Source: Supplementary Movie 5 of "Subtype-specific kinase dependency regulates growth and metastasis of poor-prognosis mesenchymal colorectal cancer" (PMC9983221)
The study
The authors sort human colorectal cancer cell lines into four molecular subtypes (CMS1-4), look for kinases that matter in each, and study what p21-activated kinase 2 (PAK2) does in lines of the mesenchymal subtype, CMS4.

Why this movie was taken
To compare the actin cytoskeleton and focal adhesions in living HuTu-80 cells (a CMS4 line) with and without PAK2. Top row: wild type (WT). Bottom row: PAK2 knock-out (KO) made by CRISPR-Cas9. Columns, left to right: Lifeact-GFP alone (grey; labels actin filaments), paxillin-mCherry alone (grey; labels focal adhesions), and the merge (Lifeact green, paxillin magenta; strong overlap looks white). It is a split-channel view of a selected region of a larger recording. TIRF microscopy, which images only a thin layer next to the glass, 60x oil objective, one image every 30 s. The clock shows minutes:seconds, from 00:00 to 62:00. No scale bar in the frames.

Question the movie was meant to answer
Do actin at the cell edge and the position of focal adhesions, and their changes over time, differ between WT and PAK2 KO cells, and if so how?

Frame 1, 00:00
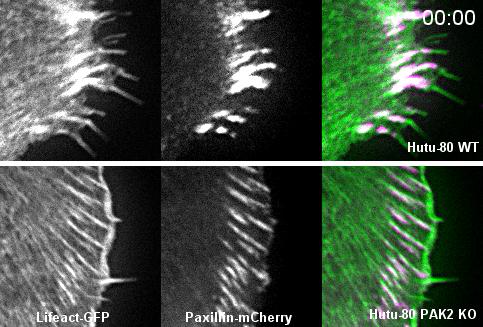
Each cell grips the glass through focal adhesions, where integrins outside connect through paxillin and other proteins to actin bundles inside. At a moving edge, branched actin polymerisation (Arp2/3, downstream of Rac) pushes the membrane forward, while myosin II pulls on the bundles and loads the adhesions. PAK kinases act downstream of Rac and Cdc42 and, in other cells, influence protrusion, contractility and adhesion turnover, so the movie asks how the edge behaves without PAK2.

The two cells already differ. The WT cell has no continuous actin rim: its edge is scalloped, with thin actin spikes projecting beyond it. Its paxillin sits in thick, clustered adhesions at the spike bases, on dense actin bundles, reaching right to the margin. The spikes could be filopodia or retraction fibres left by a withdrawing edge; the concave stretches between them suggest tension between anchor points, but only motion will decide.

The KO cell has a smooth, gently convex edge lined by a narrow Lifeact band, probably a lamellipodium, with just a couple of spikes. Behind it, slender, regularly spaced adhesions lie along straight actin bundles, most of them starting just inside the band. This arrangement suggests a broad protrusive front, though one frame cannot show whether it is advancing.

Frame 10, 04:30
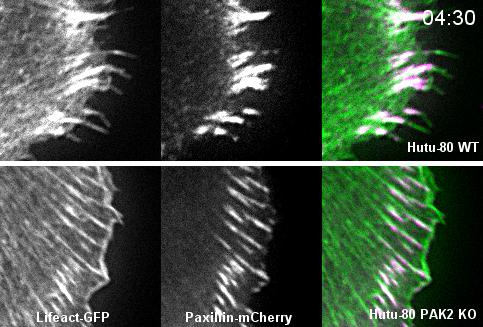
Both cells remodel actin at the edge much faster than they move their adhesions. The WT spikes lengthen, shorten and change angle within a minute or so: one in the lower group shortens, extends again by 03:00, then shrinks back. Regrowth favours filopodia over passive retraction fibres. Most large paxillin clusters hold their place, but paxillin has strengthened at the base of one lower spike, and the cell has partly filled the concavity between the middle and lower clusters. This hints at slow advance between anchored spikes, probably Arp2/3-driven.

The KO cell's long spike is gone by 01:00, and other short-lived spikes and folds come and go, probably small ruffles. Its rim thins, and the margin makes no clear net advance; the lowest part draws inward, leaving a corner held at a paxillin-rich adhesion. My "broad protrusive front" now looks doubtful: the thin, straightened rim may be partly under tension between adhesions, which keep their slender, regular layout.

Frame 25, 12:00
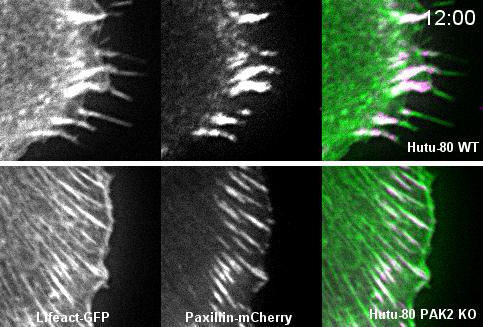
The WT cell now builds new contacts on its filopodia and joins them to older adhesions. Beyond the lowest adhesion, a paxillin spot on a spike brightens to 06:30, and by about 09:30 it and two older patches have become one bent streak. A second spot appears beyond the central middle adhesion at about 07:00, touches it by 08:30 and is nearly absorbed by 12:00. The large clusters otherwise hold their place, so adhesions grow outward along spike axes, probably because the actin bundle guides paxillin and carries the load. Other spikes shoot out and shorten without such anchoring: one lower spike reaches far out at 11:00 and is short again a minute later, a speed that suggests parallel bundles growing at their tips, probably by formins or Ena/VASP. The margin between clusters gains little, so my slow advance in the WT remains unproven.

The KO cell also makes filopodia, repeatedly: crossed spikes at its lower corner at 07:00, a thick one lying along the edge at 08:30 to 09:00, a long one mid-edge at 11:00. Each is lost or much shortened within about a minute and leaves no obvious new adhesion. Its continuous rim widens around 08:00 and thins again over slender adhesions that hardly move, suggesting balanced protrusion and retraction rather than a taut, passive edge.

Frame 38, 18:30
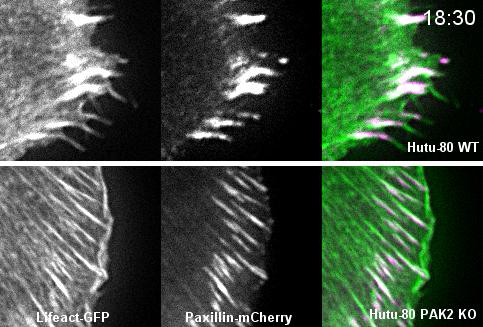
The WT cell is now building an adhesion out on a filopodium, well ahead of its margin. A faint paxillin spot appears around 13:00 near the far end of a middle-cluster spike, then moves toward the cell as the spike shortens, slowing as it brightens at about 18:00. By 18:30 it caps a short, tapered protrusion. The contact probably slips under inward pull from actin flow and myosin until it grips well enough to hold, and it offers a foothold for local advance. A smaller spot forms beyond the uppermost adhesion of the lower group from about 18:00. Some spikes show a distal segment separated from the base, so part of the filopodium has probably lifted out of the TIRF layer; some of the rapid "shortening" I described may be lifting. Between the middle and lower clusters, a web that fills in at 14:00 soon withdraws, while the lowest adhesion gains a longer actin bundle reaching back into the cell.

The KO cell keeps throwing out spikes that do not last: one near its upper edge from 15:30 to 16:30, and others at the lower corner at 12:30, 15:30 and 18:00, none leaving an obvious adhesion. Its rim thickens again near the lower corner, with little net advance over persistent slender adhesions.

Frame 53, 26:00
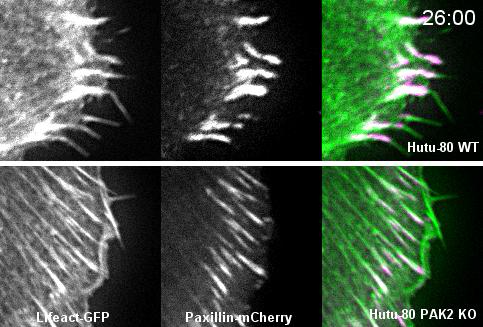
The WT cell has now turned the small contact on its filopodium into a full focal adhesion. The paxillin spot slips only a little further cellward, while the older paxillin behind it lengthens into a streak and the gap between them fills, so that by about 23:00 the two form one curved streak on an actin bundle. This fits maturation under inward actomyosin pull, with the bundle probably serving as template. The margin beside it stays deeply concave, so my "foothold for local advance" is so far an anchor without advance. Most filopodia still fail to consolidate: one reaches far out at 22:00 and is lost by 23:30, another curls into a loop at 25:00, and a persistent spike running down from the lowest middle adhesion gains no clear paxillin.

The KO cell shows its most uneven edge yet. The rim folds at mid-edge, and by 25:00 a thick actin spike slants off it, still there at 26:00 beside a second one, while the margin below draws inward. Faint paxillin puncta near the rim may be nascent adhesions, but the slender adhesions behind largely persist.

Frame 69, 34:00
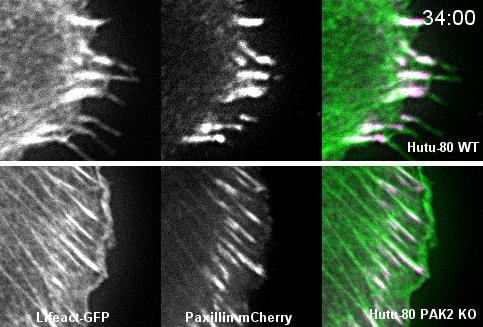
The WT cell is remodelling its adhesions along the filopodial axes rather than spreading between them. From about 27:00 the central middle adhesion thins just behind its outer tip while its main part draws back, so the tip remains as a faint paxillin spot that keeps its place on the glass in line with a filopodium. It is more likely a residual anchor than a new contact. In the lower group, the paxillin at the base of the uppermost spike, faint and beaded at first, condenses again into a distinct streak, and the lowest adhesion has pulled its outer end back slightly. The curved streak thins at its bend into an inner part and a bright outer part, so the two fused contacts may be separating. Between 30:00 and 32:30 an actin segment lies ahead of the margin with no visible base, supporting partial lifting out of the TIRF layer.

The KO cell keeps spiking until 28:30, including at its lower corner from 27:30, then resorbs its spikes: by 30:00 the rim is smooth and the mid-edge dent refilled, and by 34:00 it is wavy again. The faint puncta behind it have not matured. Most slender adhesions persist, but some inner ones dim. This fits local protrusion-retraction cycles without lasting advance.

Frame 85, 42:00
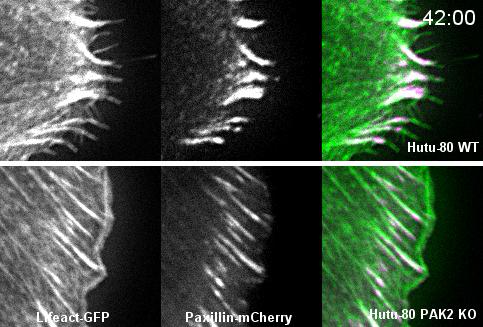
The WT cell keeps its large adhesions but reshapes them along the actin bundles that bear on them. The curved streak that I thought might be separating is continuous again by 42:00, so the thinning was probably paxillin redistributing within one adhesion. In the lower group the streaks become slimmer and more parallel, and the uppermost extends cellward while its outer end draws back, as expected under inward actomyosin pull. The main part of the central middle adhesion also keeps drawing back, while its detached tip spot stays in place, flickering in brightness, so the tip seems to grip the glass better than the part behind it. Long spikes still come and go, and many fine, short ones appear between the clusters at 42:00; sharper focus there may exaggerate their number.

The KO cell throws out a slanting spike at 35:30 and others at its lower corner at 37:00 and 39:30, and quickly resorbs them. Its adhesions are not fixed: the cluster of short inner ones below the corner shrinks to roughly half by 42:00, while the long corner adhesion extends cellward toward paxillin on the same axis. By 42:00 its smooth rim bends inward between two corners, each in line with a long adhesion. That revives partial tension between anchors, alongside protrusion-retraction cycles.

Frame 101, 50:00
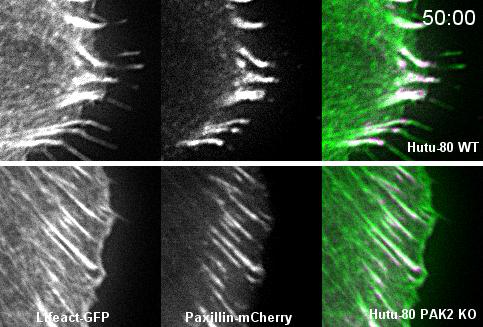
The WT cell now restores the outer end of its central middle adhesion. The tip spot, still distinct at 44:30, is bridged by paxillin from 46:00, and by 50:00 one narrow streak again reaches its position. The adhesion has reclaimed its old outer anchor, probably by rebuilding along the actin bundle that joined the two parts throughout. Beside the curved streak's inner end, a rounded paxillin patch stands out. The two lowest spikes lengthen fairly steadily from about 44:30, suggesting sustained tip growth on anchored bundles, while the margin between clusters stays concave. Actin segments again appear detached ahead of the edge.

The KO cell projects a long upper spike at 44:00, then spikes at its lower corner from 48:00 to 49:00 with another higher on the edge, and by 50:00 one upper spike remains. A short paxillin streak sharpens beside the long adhesion at the lower corner, so some small peripheral contacts may mature here too. The dent between the corners becomes shallower by 47:30 and deepens again briefly at 48:30, favouring local refilling over fixed tension, with little overall advance.

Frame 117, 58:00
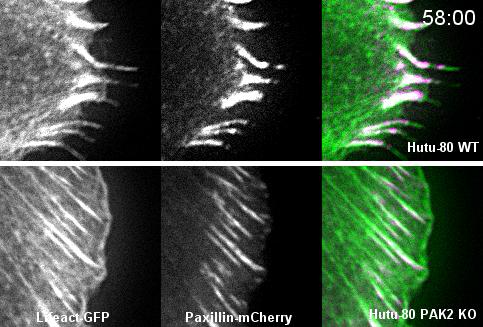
The WT cell has founded another adhesion on a filopodium. A faint paxillin spot appears far out beyond the curved streak at about 50:30, slips inward at first, then slows as it brightens by 52:30. From about 55:30 it slips cellward again. At 58:00 it nears the streak's outer end, still separate, while the actin spike extends beyond it. Outlying contacts like this keep arising on filopodia here; the inward slip fits retrograde actin flow and myosin pull on a weakly gripped contact. The rounded patch behind the streak begins to fade, probably disassembling. The two lowest spikes shorten and regrow more than once, so the "sustained tip growth" I inferred was temporary. The concavities still show no lasting advance.

The KO cell slants thick actin spikes off its upper edge at 50:30 to 51:00, dents its mid-edge by 54:00, refills it by 55:30, dents again, and ends smooth, clearly favouring protrusion-retraction cycles over fixed tension. The lower corner briefly folds into a thick actin band, then a spike, both lost. The short paxillin streak there dwindles to a faint spot, so it did not mature as I suggested, while the long adhesions persist.

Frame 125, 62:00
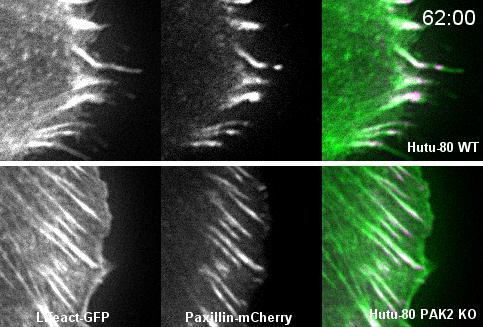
The WT cell now stabilises its newest filopodial contact: the paxillin spot beyond the curved streak stops slipping, stays separate, and is compact and bright by 61:30, while the actin spike still extends past it. The contact has probably gained enough grip to resist inward actin flow. The thick adhesion below loses paxillin from its inner part and ends concentrated at its outer tip, suggesting inner-end disassembly, though general dimming, probably focus, may exaggerate this. The concavities persist.

The KO cell keeps a continuous rim until its lower corner sharpens into a short spike by 61:30 and the margin below draws inward, another local shape change over long-lived slender adhesions.

Over the hour, these two cells differ in edge organisation more than in net advance: WT seeds adhesions on filopodia projecting beyond a concave margin, whereas KO cycles a thin, continuous rim with adhesions mostly behind it. PAK2 may therefore favour filopodial anchoring over rim formation, but one cell each cannot establish that.

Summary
Both cells grip the glass through paxillin adhesions joined to actin bundles, while faster actin polymerisation reshapes the edge. The WT cell keeps thick adhesion clusters, concave margins between them and filopodia that repeatedly extend and shorten. Some filopodia seed adhesions. Spots beyond the lowest and the central middle adhesions joined them by about 09:30 and 12:00. Another, first seen around 13:00, slipped cellward and joined older paxillin by about 23:00 as a curved streak. A further one appeared at about 50:30, slipped cellward in two bouts, then held its place, still separate, at 62:00. The central adhesion also lost its link to its outer tip from 27:00 and regained it at 46:00. This fits inward actomyosin pull on contacts that gradually gain grip, though force was not measured.

The KO cell keeps a thin, continuous actin rim in front of slender, long-lived adhesions. It makes spikes often (such as at 07:00, 11:00 and 35:30), but most vanish within a minute or so, and its mid-edge dents and refills (54:00 to 58:00), probably as local protrusion-retraction cycles. Its inner adhesions do change: a cluster of short ones largely disassembles by 42:00 while the corner adhesion lengthens cellward. Neither cell makes clear, lasting net advance; the KO margin settles slightly inward, mostly in the first 15 minutes.

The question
Partly answered. These two cells differ in both actin and adhesion position throughout (00:00, 12:00, 34:00, 50:00, 62:00). WT lacks a continuous rim, and roughly a quarter of its paxillin-rich area lies at or beyond the margin, against a few per cent in KO, where most adhesions sit behind the rim and only a few reach it at corners (12:00, 34:00). Over time, WT adds and fuses outlying contacts (12:00, 26:00, 58:00), whereas KO reshapes its rim without seeding lasting contacts ahead of it. Adhesions are not static in either cell. The companion recording of the whole cells shows the same contrast around the entire periphery, so front-versus-rear position is an unlikely explanation. In the companion MDST8 movies the KO cell also sets many adhesions behind a broad peripheral actin band, but WT has an actin rim, so the HuTu-80 filopodial edge is not general. With one cell per genotype here, cell-to-cell variation remains; more cells and PAK2 re-expression are needed.

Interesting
1. WT adhesions grow by joining filopodial contacts to older ones, so filopodia may set where and in which direction adhesions elongate. I am fairly sure of the sequence in three cases, but not of the mechanism. In spreading fibroblasts, filopodial adhesions matured only where the neighbouring lamellipodium cycled (PMC4167701); here they fuse beside a concave margin without a visible lamellipodium, which would be a different route. Image paxillin with myosin X, a filopodium-tip marker, and inhibit formins or myosin II.

2. The KO cell makes many spikes and near-rim paxillin puncta (34:00, 62:00), yet these rarely become long adhesions. Perhaps contact maturation at the edge needs PAK2, which is enriched in focal adhesions of HeLa cells and was reported to help form new ones in a lung carcinoma model (both PMC6868145). My confidence is low: the puncta are faint and WT has no comparable rim. Track puncta and spike lifetimes in many cells, including KO cells re-expressing active or kinase-dead PAK2.

3. In the last three minutes one thick WT adhesion loses inner paxillin and stays bright at its outer tip, suggesting disassembly from the inner end. A neighbouring adhesion does not dim in the same way, so focus alone is an unlikely cause, but the interval is short. Use photobleaching recovery along the adhesion, traction-force microscopy and a second adhesion marker.

